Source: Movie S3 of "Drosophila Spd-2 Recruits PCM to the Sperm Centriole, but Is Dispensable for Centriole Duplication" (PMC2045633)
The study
The authors ask what the Drosophila protein DSpd-2, the predicted ortholog of C. elegans SPD-2, does at centrosomes, including in centriole duplication and in recruiting pericentriolar material (PCM), the material around centrioles. They compare wild-type and DSpd-2 mutant flies in several tissues.

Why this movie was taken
It is part of a live comparison of mitosis in wild-type and mutant larval brain cells; a companion movie shows a wild-type cell. The cell filmed is a neuroblast from a third-instar larva mutant for DSpd-2 (P-element insertion G20143 in the gene). It expresses GFP-α-tubulin, which marks microtubules, shown here as a single greyscale channel in one panel. Neighbouring cells are partly in view. According to the authors, the cell is already in mitosis at the start, just before nuclear envelope breakdown. Frames are 30 s apart; there are 28 frames, so about 13.5 min. No clock or scale bar is printed.

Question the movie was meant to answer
How do the centrosomes, microtubules and spindle behave, and how does the cell divide, in a neuroblast mutant for DSpd-2?

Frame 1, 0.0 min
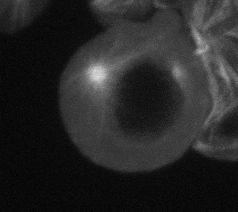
A larval neuroblast, a neural stem cell, is preparing to divide. Such cells normally divide asymmetrically, renewing themselves and budding off a small ganglion mother cell. As they enter mitosis, their centrosomes mature: centrioles gather PCM, including γ-tubulin complexes that nucleate microtubules, and the two asters move apart to set the spindle poles. In wild-type neuroblasts one centrosome typically stays active and anchored at the apical cortex, while the other regains activity late. This mutant tests how much of that depends on DSpd-2, and whether chromatin- and kinetochore-driven microtubule assembly can cover any shortfall.

The nucleus still excludes GFP-α-tubulin, leaving a sharp dark disc, so its envelope remains a barrier to tubulin. The cell is round and its cytoplasm holds mostly diffuse tubulin, unlike the neighbour with its dense interphase-like bundles. Two microtubule foci flank the nucleus, not yet fully opposite: a large one, with faint microtubules running along the nucleus, and a much weaker one hugging the envelope. Two separated organising centres therefore exist despite the mutation. Their inequality could be normal neuroblast asymmetry, impaired PCM recruitment, or one focus lying out of the focal plane; this frame alone cannot separate these.

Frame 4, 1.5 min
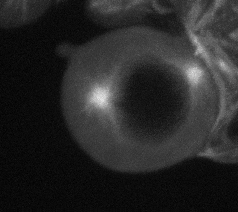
The two centrosomes are still moving apart around the intact nucleus, and the weaker one is gaining microtubules. The dominant focus has slid along the nuclear side, while the other has shifted outward toward the neighbouring cell, so the angle between them widens from roughly 110° to 140°. Dynein at the envelope or cortex and kinesin-5 pushing between asters are the likely motors, though neither is visible here.

The weaker focus brightens steadily over successive frames and sends microtubules along the envelope in both directions. That weakens the idea of a fixed inequality and fits late activation of the second centrosome, as in normal neuroblasts, although drift into focus could contribute. If it is real maturation, this mutant can still assemble some nucleating material; whether it reaches wild-type amounts cannot be judged here.

The nucleus still excludes tubulin, so spindle assembly has not begun. One cortical bulge retracts and a small bleb forms elsewhere, suggesting a contractile cortex.

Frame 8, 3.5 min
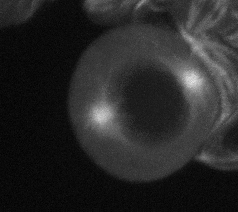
The centrosomes have almost reached opposite sides of the nucleus, and its envelope has probably begun to leak. The initially dominant centrosome does most of the travelling, sliding along the nuclear side mainly in the first minute or so and then slowing. The partner beside the neighbouring cell shifts little, and the angle between them opens from about 145° to about 165°, a value reached by 2.5 min. Separation along the envelope therefore still works in this mutant.

The partner has caught up and slightly overtaken: by 2.5 min its aster is as bright as the first and it then stays somewhat brighter, with microtubules fanning along the envelope on both sides. This strengthens the case for late activation, although the first aster also dims by about a tenth, perhaps from a focus shift. Near-equal tubulin signal does not show that PCM levels are normal.

In the latest frame the nuclear interior brightens evenly after holding steady until 3.0 min, and its rim softens. This probably reflects tubulin entering as the envelope becomes permeable, but no microtubules have invaded yet. The bleb has retracted, leaving a smoothly rounded cell.

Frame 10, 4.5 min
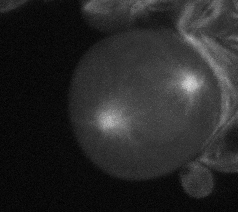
The nuclear barrier has failed, and the cell is passing from prophase into early spindle assembly. Tubulin floods the nuclear region within a single 30 s interval, between 3.5 and 4.0 min. The leak at 3.5 min was therefore only partial, about a fifth of the total rise, and the main breakdown comes just afterwards. The former nuclear area then looks about a quarter brighter than the surrounding cytoplasm. In other Drosophila cells, remnant membranes around the spindle help concentrate soluble tubulin there, and early chromatin-driven assembly could add to it, but no distinct filaments appear here.

With the envelope no longer holding them apart, the asters move nearly 10% closer by 4.0 min, mainly because the outer one steps inward; it then slides sideways rather than continuing inward. Their microtubules first keep straight fans along the old nuclear edge, then spread diffusely into the interior by 4.5 min, presumably beginning to search for kinetochores. Both poles remain focused despite the mutation.

A small rounded body with its own darker interior comes into view beside the neighbour at 4.0 min and then touches the neuroblast. It is already separate when first seen, so it is more likely a loose small cell or fragment than a bleb of the dividing cell.

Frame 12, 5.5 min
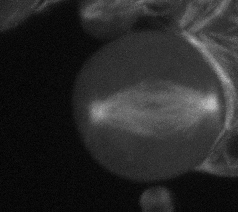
The neuroblast has built a bipolar spindle within about a minute and a half of losing its nuclear barrier, so this mutant can still organise two poles and join their microtubule arrays. By 5.0 min, microtubules from both poles cross the former nuclear region, while some still splay sideways from the pole beside the neighbour. By 5.5 min they have gathered into a broad, fusiform spindle. Capture by kinetochores, crosslinking and microtubule growth near chromatin or from existing microtubules (augmin) probably all contribute. The dark central patch is probably unlabelled chromosomes; their alignment cannot be judged.

The poles barely separate at first, then move nearly 25% further apart in the last 30 s, perhaps as kinesin-5 slides antiparallel microtubules. The axis also turns about 20°, which may reflect cortical pulling. Yet few astral microtubules are now visible, and both poles look smaller and dimmer. Weak PCM could contribute, but the wild-type companion cell also loses most of its visible aster as its spindle forms, so tubulin shifting into the spindle is at least as likely.

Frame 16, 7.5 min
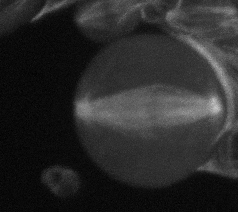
The neuroblast is turning its early spindle into a longer, metaphase-like one that spans almost the whole cell. The poles move about 11% further apart by 6.0 min, then separation slows towards a plateau, with little change after 7.0 min. Such slowing suggests that outward sliding, probably by kinesin-5, comes to be balanced by inward forces, chromosome tension or cortical resistance. The cell stays round and no central gap opens, so this is not anaphase elongation.

The outer pole does most of the travelling and ends pressed against the cortex, where dynein pulling could help. Short microtubules fan along the cortex from both poles by 7.0 min, so aster loss is not complete, but long astral microtubules remain scarce. The axis only rocks by a few degrees, suggesting fairly stable anchoring.

The central dark patch gives way to a faint equatorial band, while brighter bundles, perhaps kinetochore fibres, run in from the poles. Chromosomes may be aligning, but unlabelled chromatin leaves this uncertain.

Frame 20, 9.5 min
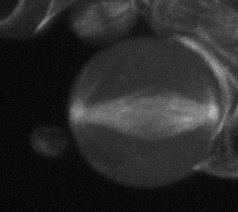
The neuroblast is holding a bipolar, metaphase-like spindle for about two more minutes. Pole separation stays within a few percent until 9.0 min, then may rise by about 6% at 9.5 min, which is too small and brief to call anaphase. Steady length probably reflects balanced microtubule sliding, growth and depolymerisation while the checkpoint awaits correct kinetochore attachment, but unlabelled chromosomes hide whether alignment is complete.

The axis tilts about 6° by 8.0 min, then swings back. Both poles stay close to the cortex, so mild rocking within a cortical tether is likely, although the spindle also nearly fills the cell.

By 9.0–9.5 min the spindle tapers more sharply towards its poles, and brighter bundles stand out in both halves at 9.5 min. These may be kinetochore fibres, seen partly through a focus change. The outer pole now shows a faint astral strand reaching along the cortex. Some longer astral microtubules can therefore form in this mutant, though they remain sparse.

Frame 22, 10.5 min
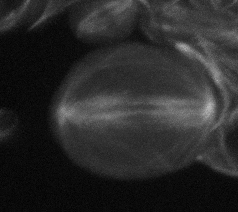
The neuroblast has almost certainly entered anaphase, so its checkpoint has been satisfied in spite of the mutation. At 10.0 min the spindle is still broad, with a darker centre crossed by separate bundles. By 10.5 min it has narrowed sharply at the equator, leaving two denser half-spindles joined by thin, nearly parallel fibres. This fits loss of cohesion, with kinetochore fibres retracting and interpolar microtubules remaining as an early central spindle, although the chromosomes are unlabelled.

The poles move about 9% further apart over the minute, probably through interpolar sliding, and the outer one does most of the travelling. The cell stays nearly round until 10.0 min, then lengthens by about 8% and narrows by a similar amount. Cortical relaxation at the outer pole, equatorial contraction or spindle pushing could each contribute; no furrow is visible yet.

Astral microtubules now curve along the cortex from the outer pole, and the other pole spreads into a crescent. Their scarcity in metaphase was therefore partly stage-dependent, or due to focus.

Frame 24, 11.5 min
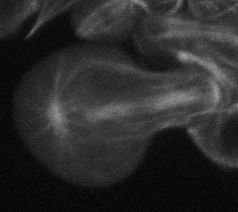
The neuroblast is in late anaphase and has begun an asymmetric cleavage, which confirms the anaphase call. The outer cortex balloons mostly within the first 30 s, leaving its centrosome well inside the cytoplasm, while the cell narrows near the neighbour. In other fly neuroblasts, polarity cues bias myosin and cortical relaxation this way, so cytoplasm is probably being pushed into the future neuroblast. Any tether holding the outer pole to the cortex has therefore loosened.

By 11.5 min, opposed furrows roughly halve the cell's width there. They lie neighbour-side of the spindle midpoint, predicting a small daughter, probably a ganglion mother cell.

The poles separate by a further 10% or so. Two dense central-spindle bundles flank a dimmer midzone, and tubulin-poor zones behind them may hold the chromatids. From the outer pole, long astral microtubules curve toward the furrow, while the other pole thins to a crescent. Unequal late asters are normal here, so this mutant still forms astral microtubules and positions an asymmetric furrow.

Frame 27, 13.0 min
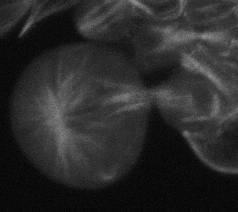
The neuroblast is finishing an asymmetric cleavage, which bears out the small daughter predicted at 11.5 min. Its furrow closes at a fairly steady pace, narrowing the connection to about a third of its 11.5 min width, presumably through an actomyosin ring. The large daughter rounds up, while the small one stays wedged against the neighbour.

The central spindle is squeezed into a tight bundle, and its dim midzone, initially on the large-daughter side of the constriction, lines up with it by 13.0 min. The narrowest point and the midzone approach each other by similar amounts, although the changing shape of the furrow could account for some of this. In other fly neuroblasts, polarity cues and the central spindle both help place the furrow. Tubulin still crosses the neck, so abscission has not visibly occurred.

The large daughter's aster expands strongly, radiating long microtubules as falling Cdk1 activity probably favours their growth. The mutant therefore still supports substantial late aster assembly, though its core is broad and its PCM unmeasured. The small daughter keeps only a crescent, beside a dark oval that is probably chromatin or a reforming nucleus.

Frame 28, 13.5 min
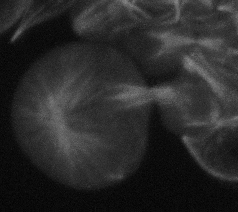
The neuroblast is turning its central spindle into a midbody-like bridge, but the two daughters are not visibly separated. Ingression has stalled for now: the neck is about as wide as 30 s ago, probably because the ring is closing against packed microtubules. The loose bundles on the large-daughter side gather into one dense bundle, matched by a shorter one in the small daughter. Between them, the dim midzone stays at the neck, probably where antiparallel ends overlap, crosslinked by proteins such as PRC1/Feo and kinesin-6.

In the large daughter, fibres linking aster and bridge thin out, leaving a smoother, tubulin-poor area cupped by the aster. This may be a reforming nucleus, although focus has softened. The aster remains broad rather than compact. The wild-type companion also spreads its telophase aster, but at a similar time after anaphase it is drawing back into a compact focus, so loosely organised or less PCM is possible here, as is cell-to-cell variation.

Nuclear breakdown to anaphase took about 6 min, giving no sign of a long checkpoint arrest, though the wild-type cell took only about 4 to 4.5 min. In this cell, losing DSpd-2 function did not block bipolarity, chromosome-separation-like movements or asymmetric cleavage.

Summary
In this DSpd-2 mutant neuroblast, two centrosomes and their microtubules support an apparently bipolar, asymmetric division. At 0.0 min one centrosome carries a large aster and the other a weak one. The weak one gains microtubules, matches its partner by 2.5 min and then slightly outshines it, while the two move apart. The nuclear barrier leaks at 3.5 min and fails by 4.0 min, letting tubulin flood in. By 5.5 min microtubules from both poles form a fusiform spindle, probably helped by kinetochore- and chromatin-driven assembly. The spindle lengthens to span the cell by 7.5 min and then holds steady, probably under balanced sliding and shortening forces. By 10.5 min it splits into two half-spindles joined by interpolar bundles, marking anaphase. The outer cortex then expands and an off-centre furrow forms by 11.5 min, probably through biased actomyosin contractility. By 13.5 min a narrow tubulin-filled bridge links a large daughter, with a broad aster, to a small one. Abscission is not seen.

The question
The movie answers this partly. Two centrosomes separate and nucleate visible asters (0.0–4.5 min), a bipolar spindle forms (5.5–9.5 min), and the cell enters anaphase and cleaves asymmetrically (10.5–13.5 min). In this cell, losing DSpd-2 function therefore does not prevent bipolarity or late aster growth. This fits other work: in brain cells lacking DSpd-2, centrosome maturation is reduced but not abolished, and centrosomes still form asters (PMC4175739); mitotic centrosomes in null mutant brains keep about 77% of wild-type γ-tubulin, recruited through Cnn (PMC10497398).

Beside the wild-type companion the visible differences are modest. Relative to cytoplasmic tubulin, the mutant asters are about a quarter dimmer at their peak just before nuclear breakdown, but similar just after. Long astral microtubules are sparse in metaphase (7.5 min), yet also few in the wild-type cell at that stage, so this alone does not show weak PCM. Nuclear breakdown to anaphase takes about 6 min against 4 to 4.5 min in wild type, a possible short delay rather than an arrest. With one cell each, uncalibrated contrast and unknown focal planes, none of these differences is secure. GFP-α-tubulin does not show centrioles, PCM or chromosomes, so duplication, recruitment and segregation fidelity remain untested.

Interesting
First, the initially dominant centrosome goes to the large daughter, while the late-activating one goes to the small daughter. In wild-type neuroblasts the active daughter centriole is usually retained by the neuroblast (PMC7433902), so this asymmetry may survive without normal DSpd-2. The late one is nevertheless the brighter pole from about 2.5 to 11.0 min, so early dominance does not persist as stronger tubulin signal; focus may contribute. I am moderately confident of the tracking, less of centriole identity; imaging Centrobin with a PCM marker would test it.

Second, asters sparse in metaphase give way to a large, bar-like aster by 13.5 min. The wild-type cell makes the same switch, including a broad core, so the expansion itself is probably normal and may follow falling Cdk1 activity. What differs is that the wild-type core is already compacting at a similar time after anaphase, while the mutant's is still broadening. Slower gathering or dispersed PCM could explain this, but one cell each cannot show it; longer volumetric imaging of γ-tubulin and EB1 in mutant, rescued and wild-type cells would test it.

Third, the furrow starts neighbour-side of the dim midzone at 11.5 min, and the two coincide by 13.0 min, each covering about half the gap. Cortical polarity may place the furrow first, with furrow and central spindle then converging. In other fly neuroblasts, myosin first clears from the apical cortex under polarity control, and central-spindle signals later drive it from the basal cortex toward the furrow (PMC5680339), which could shift a furrow this way. I am moderately confident; imaging myosin and Feo, with polarity perturbed, would test this.

